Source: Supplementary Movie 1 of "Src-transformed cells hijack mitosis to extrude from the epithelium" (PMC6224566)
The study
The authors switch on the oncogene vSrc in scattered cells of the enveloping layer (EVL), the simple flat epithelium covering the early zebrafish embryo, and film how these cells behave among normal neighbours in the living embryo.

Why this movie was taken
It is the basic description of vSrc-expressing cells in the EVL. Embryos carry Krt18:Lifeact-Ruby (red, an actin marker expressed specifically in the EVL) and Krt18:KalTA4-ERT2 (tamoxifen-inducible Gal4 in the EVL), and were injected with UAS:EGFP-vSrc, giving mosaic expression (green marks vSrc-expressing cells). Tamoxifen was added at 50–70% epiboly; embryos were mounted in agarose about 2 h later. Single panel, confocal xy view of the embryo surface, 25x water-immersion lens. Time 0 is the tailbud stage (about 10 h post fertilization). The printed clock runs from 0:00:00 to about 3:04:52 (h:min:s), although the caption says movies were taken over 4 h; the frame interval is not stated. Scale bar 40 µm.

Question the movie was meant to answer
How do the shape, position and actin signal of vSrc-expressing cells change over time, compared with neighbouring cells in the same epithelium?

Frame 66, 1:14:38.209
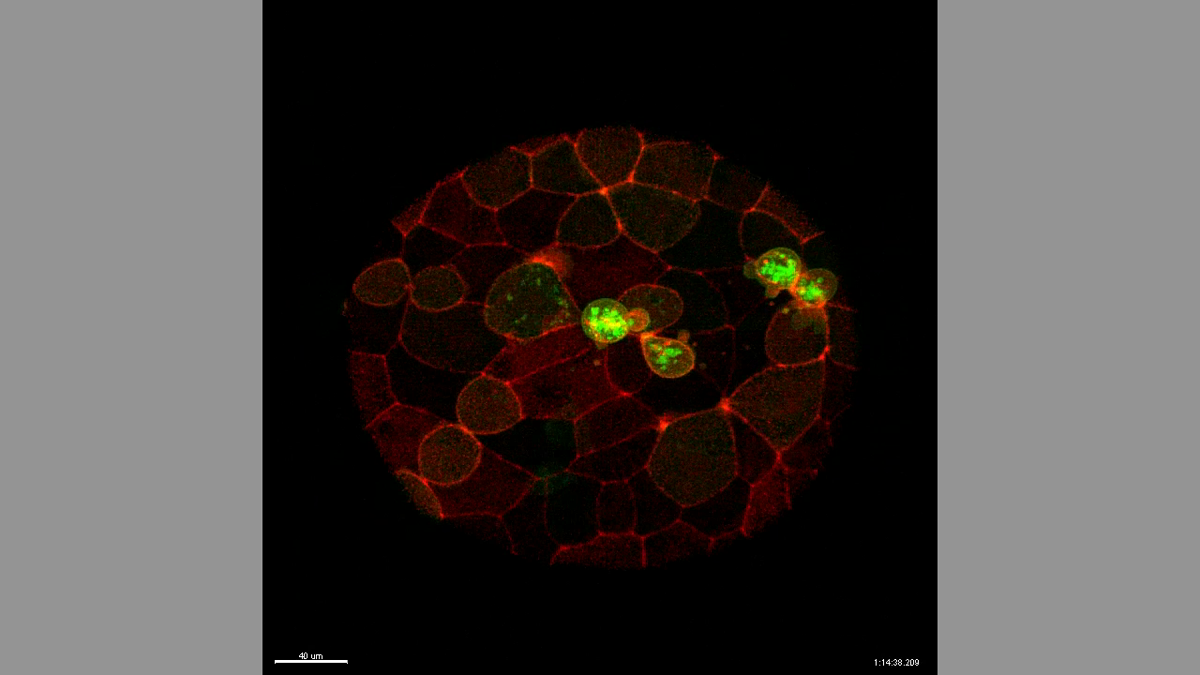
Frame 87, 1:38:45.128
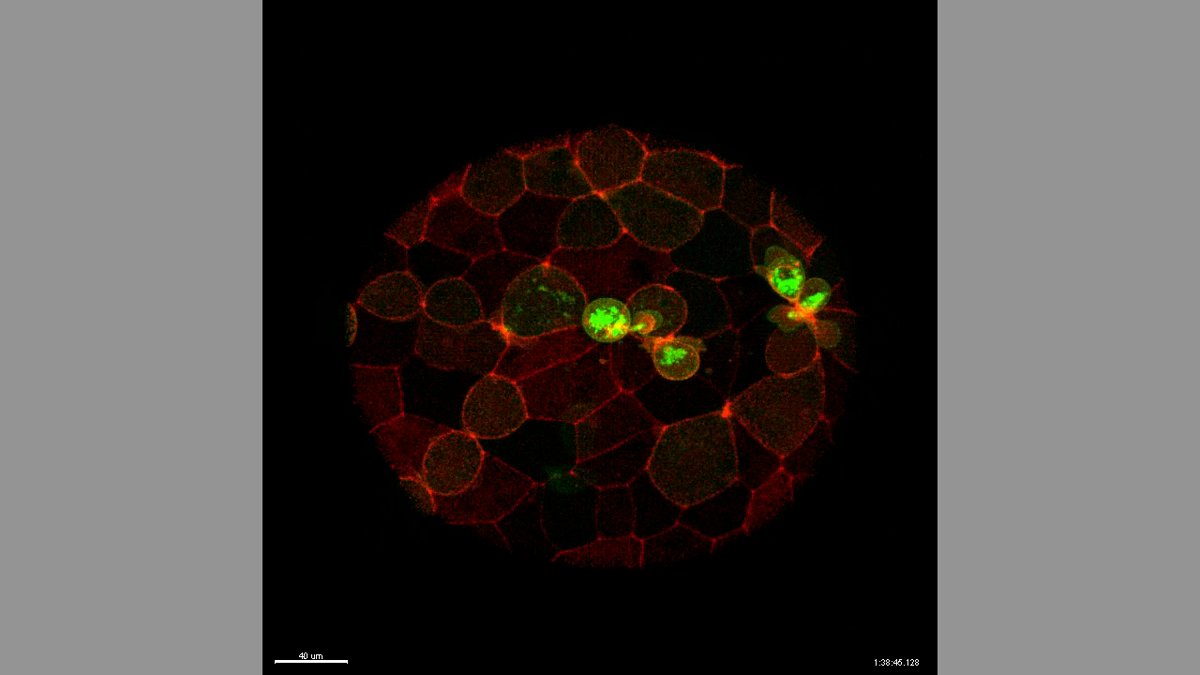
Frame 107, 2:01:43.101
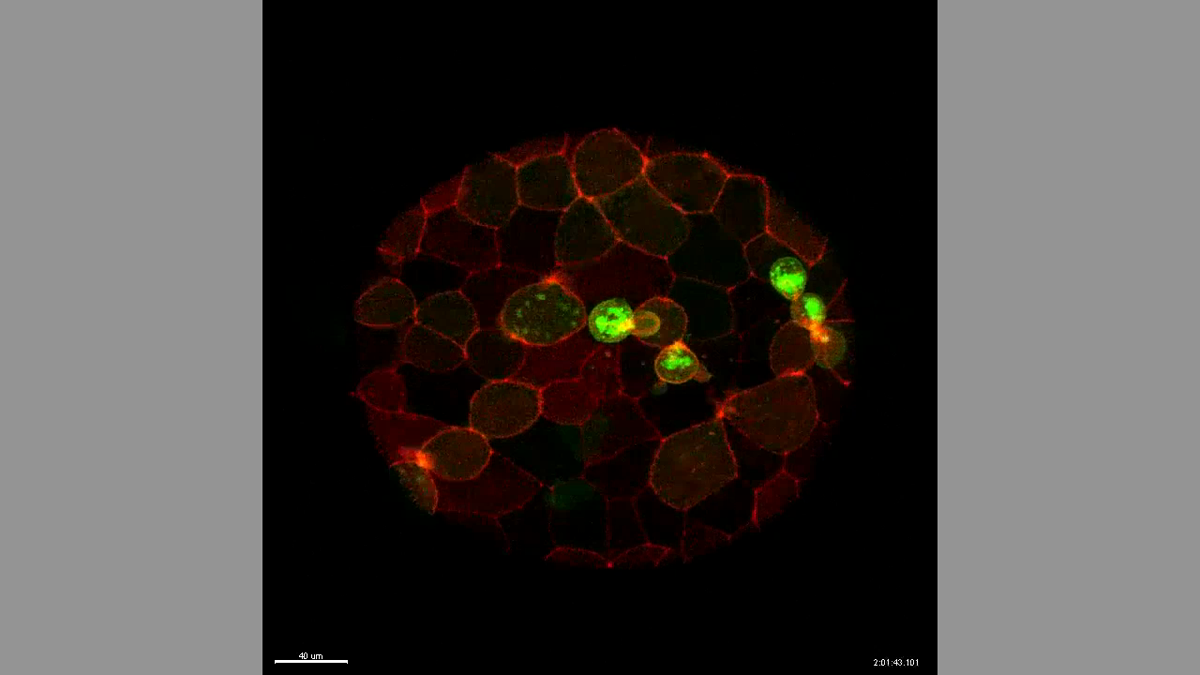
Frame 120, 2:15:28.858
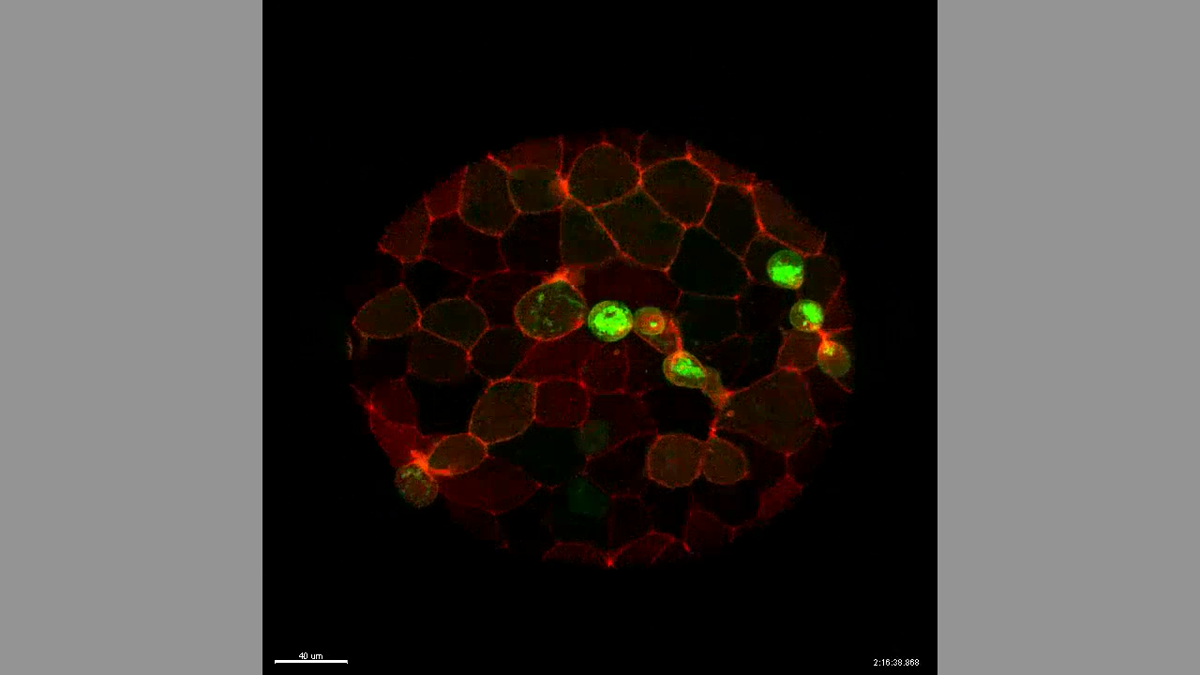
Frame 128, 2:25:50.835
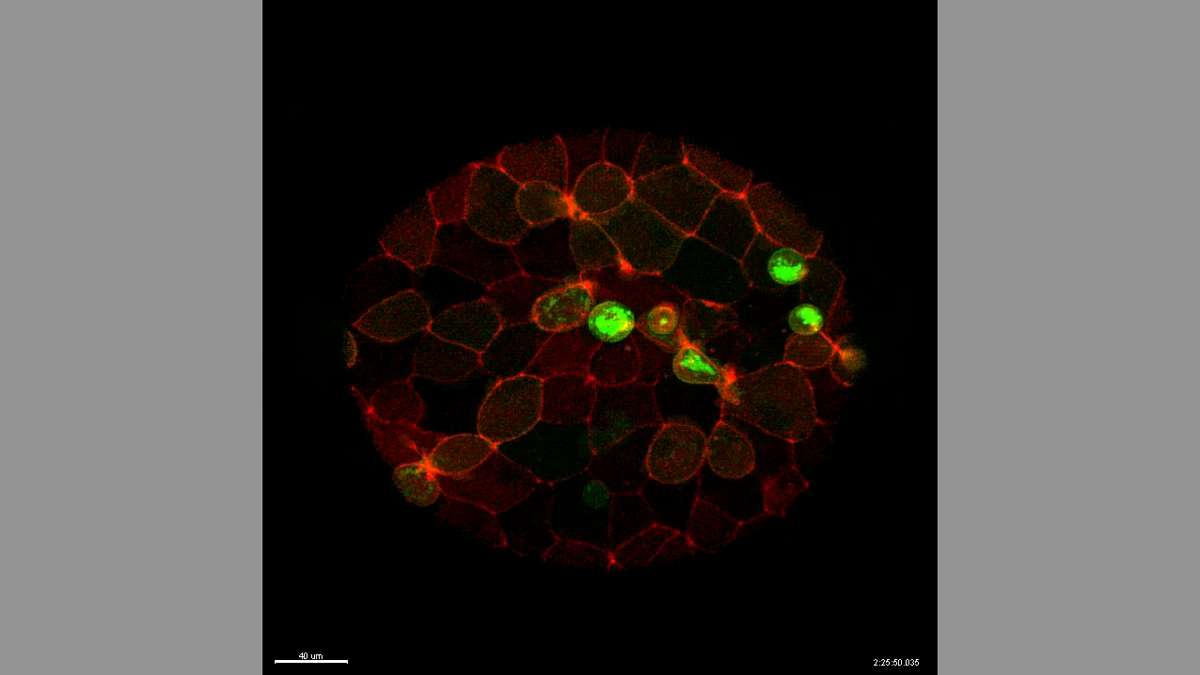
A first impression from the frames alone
The central cell's neck closes far more slowly than ordinary cytokinesis in the same field. Seen: the central cell already has a Lifeact ring narrower than its body, plus a separate lobe, by about 1:14. The bridge thins away only near 2:12 (the notes' companion side view dates the break to between 2:10:54 and 2:12:03). In the same field a faint cell goes from first pinch to two touching daughters in about 3 min, in the plane of the sheet and at nearly the same clock time. Inference: if the neck is a ring like a cytokinetic one turned across the sheet, it stalls for close to an hour or tightens in steps, perhaps because it is loaded by junctions. Alternatively, slow junctional constriction makes the neck and a fast severing step only finishes it. The two models differ in when cytokinetic proteins should arrive.

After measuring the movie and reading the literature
A slow cell pinch, but an unfair stopwatch
A cancer-gene cell in a fish embryo's skin stays joined to its lower fragment by a thin neck for at least about 20 minutes before breaking free, but the claim that this is far slower than normal division compares the final break in one cell with the first pinching-in of another.

The tests the claim most needs could not be run: true neck diameter in raw z-stacks, severing time in the normal divisions, and ring or chromatin markers in this cell. What could be measured does not support unusual slowness.

The bright vSrc cell bulges outward from a thin skin, pushes a smaller lobe inward, and parts from it. The lobe is distinct by about frames 55-66. An EGFP tongue crosses to the lobe and becomes an isolated bead between frames 114 and 115; the side-view surface splits one frame later. The clock is even.

Two parts of the description fail. The Lifeact ring, about 10 µm wide, sits on the lobe and not at the bridge. And the neck does not simply close slowly. From above, the bridge is 2-4 µm wide through frames 80-98, about 20 min. From the side it is 13 µm at frame 67, 5-6 µm at 80-83, 15 µm at 109-110, then 13 to under 3 µm between 112 and 115. Read literally, the last closure is as quick as a furrow, the first reader's own refutation. I hold back, because a smoothed surface merges a lobe resting on its parent; my measures from above likewise still report a neck after the break. The diameter at frames 100-114 is unresolved.

The comparison is also unequal. In 3 of 3 neighbouring divisions, daughters touch within about 3-7 min. In the one outlined, contact remains 16-18 µm minutes later: ingression, not severing. None of the three was timed to severing. In Movie 3, the one normal mitosis with Anillin, the band shortens from 17 to 5 µm over seven frames and lingers; Supplementary Fig. 3A gives 25 min from band to focus. Overexpressed Anillin may affect that time.

A lasting neck was seen in 2 of 2 vSrc cells examined, this one and Movie 4's, the latter timed by eye at roughly 40 min. There Anillin sits at the strand base and the nucleus stays intact. That matches the paper: a junctional Anillin ring built long before the split, without a spindle or full nuclear-envelope breakdown. Fig. 1c already shows this cell joined to its lobe from 0:52 to 2:00, and the authors told reviewers it is not misoriented division. I did not view Figs 3-9.

So the lasting bridge is seen; its cause in this cell is inferred (about 0.7 for the authors' junctional ring). The claimed contrast is mostly a mismatch of stages. A hold-then-sever step in one cell remains possible and untested.

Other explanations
1. Stage mismatch (ingression compared with severing) creates most of the contrast. FOR: 16-18 µm contact after the '3 min' division; in Movie 3 (1 of 1 normal mitosis) the Anillin band shortens 17 to 5 µm over frames 13-20 and is 2.7 µm at 29; Supplementary Fig. 3A times band to focus at 25 min (0:40 to 1:05). AGAINST: Anillin-GFP is overexpressed; severing was not timed in the 3 in-field divisions; 3 of 3 of those do ingress within minutes. Probability 0.8; compatible with the best explanation.

2. Neck stays wide until a fast final closure (the reader's refutation test). FOR: Movie 2, 15 µm at 109 to under 3 µm at 115. AGAINST: smoothed isosurface merges touching bodies; thin bridge in xy at 80-98. Probability 0.2.

3. Lobe as a bleb, with cytoplasm moving in and out and no graded ring. FOR: changing protrusions and the non-monotonic width. AGAINST: final scission. Probability 0.2 as main driver.

4. Misoriented true mitosis. FOR: timing near a division in the field. AGAINST: intact nucleus in the Movie 4 cell, no spindle in the paper. Probability 0.05.

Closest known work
Nearest opened paper: PMC6224566 (source): same cell, same split and the Anillin-ring model. Left as new: only a neck-width time course for one cell and the caution about the comparison.
PMC8460252 (opened in passages): zebrafish EVL cells delaminate by gradual apical constriction, keeping long-lasting apical contacts before detaching; same epithelium, but normal progenitors, no oncogene, inward movement.
PMC5653239 (search abstract only): actomyosin abscission in neuronal delamination; non-mitotic scission in another tissue.
PMC10709429 (search abstract only): contractile-ring mechanosensation in C. elegans; concerns true cytokinesis.

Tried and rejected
Automatic neck measurement in Movie 4 jumped between the real neck and constrictions in the lobe, so only the visual duration is used. Green-only segmentation of dividing cells failed; red+green gave outlines only at a low threshold, with jumps. The xy neck measures failed a check: they still returned a neck after the break. Movie 3 frame time rests on matching Supplementary Fig. 3A (about 5 min) or the 4 h caption (about 4.4 min). Searches returned no paper on ring speed in extrusion; three searches cannot show that none exists.

